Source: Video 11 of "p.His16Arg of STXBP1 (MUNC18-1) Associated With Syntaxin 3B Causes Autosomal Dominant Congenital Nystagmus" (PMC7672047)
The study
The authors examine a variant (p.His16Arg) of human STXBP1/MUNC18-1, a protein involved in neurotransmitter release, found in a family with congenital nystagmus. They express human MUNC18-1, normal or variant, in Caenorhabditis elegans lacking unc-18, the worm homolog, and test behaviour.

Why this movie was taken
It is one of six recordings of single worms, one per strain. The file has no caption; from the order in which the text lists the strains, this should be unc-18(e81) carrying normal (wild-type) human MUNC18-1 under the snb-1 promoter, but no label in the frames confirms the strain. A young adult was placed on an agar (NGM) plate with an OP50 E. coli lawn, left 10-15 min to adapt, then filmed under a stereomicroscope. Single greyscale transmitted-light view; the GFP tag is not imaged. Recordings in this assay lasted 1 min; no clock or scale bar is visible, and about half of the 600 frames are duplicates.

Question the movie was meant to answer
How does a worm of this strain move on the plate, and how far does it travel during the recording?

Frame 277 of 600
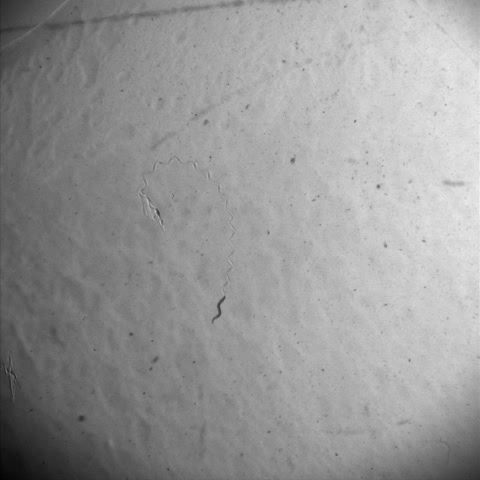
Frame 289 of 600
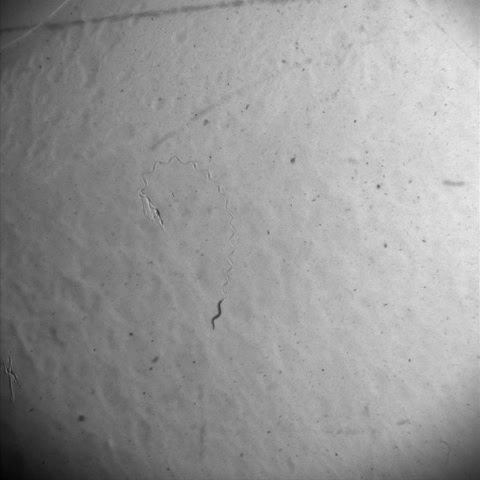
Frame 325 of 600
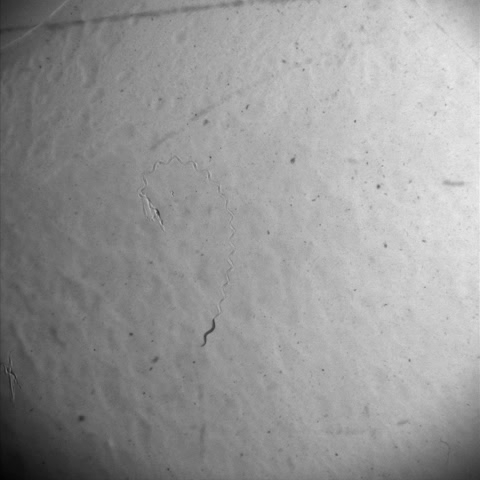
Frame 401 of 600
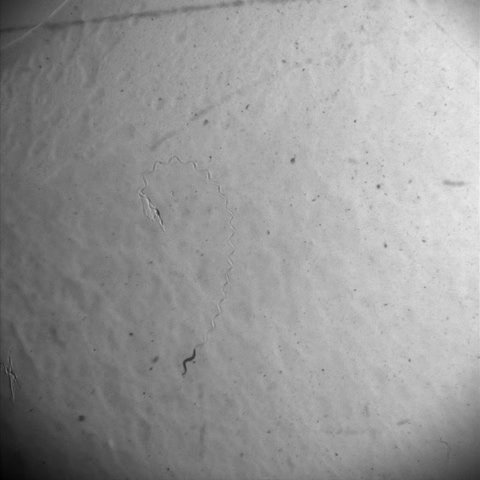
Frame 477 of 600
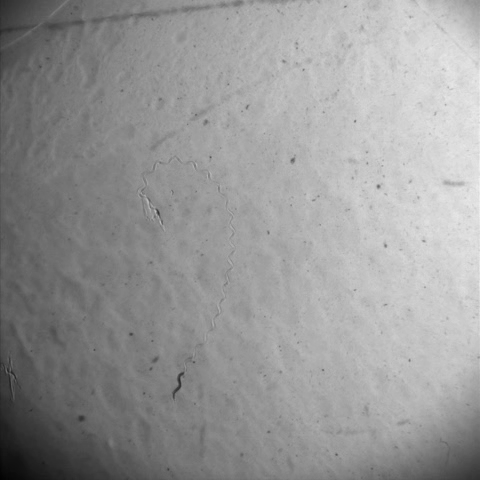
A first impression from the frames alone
The deep outward bend that ends the inward arc coincides with the head meeting a dark speck. Seen: the speck is present and fixed from the first frame. The head tip lies against it at about frame 359, the neck curls past it on the inward side by frame 376, and by frame 393 the speck sits in the hollow of the deepened bend. My notes placed the deepest outward bend of the forward run at about 38 s (frames 376-393) and treated it as spontaneous. From established knowledge: touch to the nose or side of the head changes head bending in C. elegans through head mechanosensory neurons (such as OLQ and IL1) and RMD-class motor neurons, and small objects can also steer a body mechanically. Inference: the course change may be an evoked or mechanically guided avoidance bend, not the lapse of an internal turning bias. If so, it is a small incidental test of sensorimotor function in this worm. One coincidence, and the speck may lie below the surface.

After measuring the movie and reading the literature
Deep bend beside a speck: touch not shown
A crawling worm passes very close to a tiny fixed speck and then makes its deepest bend of the run, but that bend starts after the head has passed and curves toward the speck's side, so avoidance is not supported, and whether the speck matters at all stays open.

First, what is missing: the tests that could settle the cause (placed beads, touch mutants, a focus series) cannot be run on these files, and one test I could run leans partly against my reading.

The first reader saw the worm's course change where its head reaches a dark speck, and suggested touch or mechanical steering. Part of this is seen. The speck is fixed. The traced head end comes within 3-4 px of its centre at frames 357-360. The next outward head bend, at frame 382, is the deepest of 13 in the forward run: 6.3 in curvature times body length, others at most 5.6. The heading, turned inward to 128 degrees, drifts back to about 110.

Avoidance fails on timing and direction in this one event. The bend made while the head is beside the speck is the inward one, of ordinary depth and on schedule. The deep outward bend begins at about frame 372, with the head tip 10 px past, and curves toward the speck's side; a withdrawal retracts the nose from the stimulus. No reversal follows until about frame 470. Contact is not shown: a bright gap persists in every profile, about 1.4-2.2 px beside the body by a blur model, though a thin nose could bridge a pixel.

Is it coincidence? In the same run a similar lapse of the arc occurs near frame 205, with the next deepest outward bend and no prominent speck at the head. Over 13 near passes in four of the five tracked movies, following bends are not significantly deep (mean chance rank 0.44, p 0.14; without this event 12 passes, 0.46, p 0.24). Against coincidence: for the 5 darkest specks the following bends are deeper than chance (p 0.018; 0.068 for the 4 without this event), and in H16R the deepest bend of 25 comes beside a speck, toward its side. That contrast cut-off was chosen afterwards, events within a movie are not independent, and there is one worm per strain. In N2 two of these specks were overlapped by the worm and unchanged; the unc-18-rescued worm shows no effect.

Figure 2D of the paper shows this recording with its trail and course change, without discussing them. Irregular jumps of bend amplitude during crawling are already described. I commit to ordinary gait variation beside a bystander speck, at about 70%; the mechanism is untested. What remains new is only a weak hint, pointing toward specks rather than away.

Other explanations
Delayed bend toward a speck, e.g. exploration, rebound after light touch or local attraction (about 12%). FOR: the deepest same-side bends of two movies are toward a nearby speck (main 6.3, rank 0.07; H16R 8.9, rank 0.06), and both dark specks met by N2 have a toward-side bend of rank 0.03 or 0.06 within two such bends; the worm lingers near the speck in H16R. AGAINST: the unc-18-rescued worm shows none at its dark speck (ranks 0.52, 0.63); the N2 specks were overlapped, not skirted; H16R also makes bends of 7.3-7.9 elsewhere; all-speck test p 0.14.
Head withdrawal or nose-touch avoidance (about 8%). FOR: approach to about 1 px; side-of-head touch evokes withdrawal. AGAINST: the away bend is ordinary, the unusual bend is late and toward the speck's side, no reversal until about frame 470, no contact visible.
Mechanical guidance (about 5%). FOR: the body stays 4-5 px from the speck while passing. AGAINST: a gap persists, the speck never moves, and constant distance is what following the head's track gives anyway.
Embedded or optical speck: undecided, compatible with the best explanation. It is sharp (sigma about 0.8 px) and fixed; two N2 specks of similar contrast were overlapped by the worm and kept their contrast, so not every such speck is an obstacle.
Tracking artefact (about 5% for the exact ranks): the bend itself is plain in raw frames, but curvature at the head end is noisy.

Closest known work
Nearest, opened: PMC3391229. Crawling trails on agar are piecewise harmonic in curvature with irregular jumps of amplitude, wavevector and phase. Same: an isolated deeper bend changes the course with no obstacle needed. Differs: no unc-18 strains and no specks in the passages read. Left as new: only a weak, post hoc hint that bends near dark specks may be deeper.
Opened: PMC4281349: side-of-head touch evokes a withdrawal by bending of head muscles, needing OLQ and IL1. Differs: retraction from the stimulus; here the unusual bend is late and toward its side.
Opened: PMC3145979: nose-touch circuit, an eyelash in the path scored by reversal. Differs: no reversal near the speck.
Opened: PMC2430527: in agar post arrays, mec-4 and mec-10 mutants lose enhanced locomotion. Differs: 300 um posts in buffer.
Not opened (search results only): PMC6010301, PMC7819614; PMC8614121, PMC11074783.

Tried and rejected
First tracker with local flat field merged speck and head; replaced by background subtraction. First encounter test counted the worm's own trail as specks; replaced by one using only background from before arrival. In a check the medians (near 0.44, n = 12; crossed 0.53, n = 22) were flat but included many faint specks and overlapping bends; the side-specific permutation test was added and weakened my first conclusion. A check has 13 near passes because a borderline one (body distance 2.0 px) is counted in. Cycle length as the cause of the deep bend: not significant. My difference test did not recover the duplicate frames because of compression noise, so timings hold to about 1-2 frames. Searches for steering by obstacles gave no direct precedent.

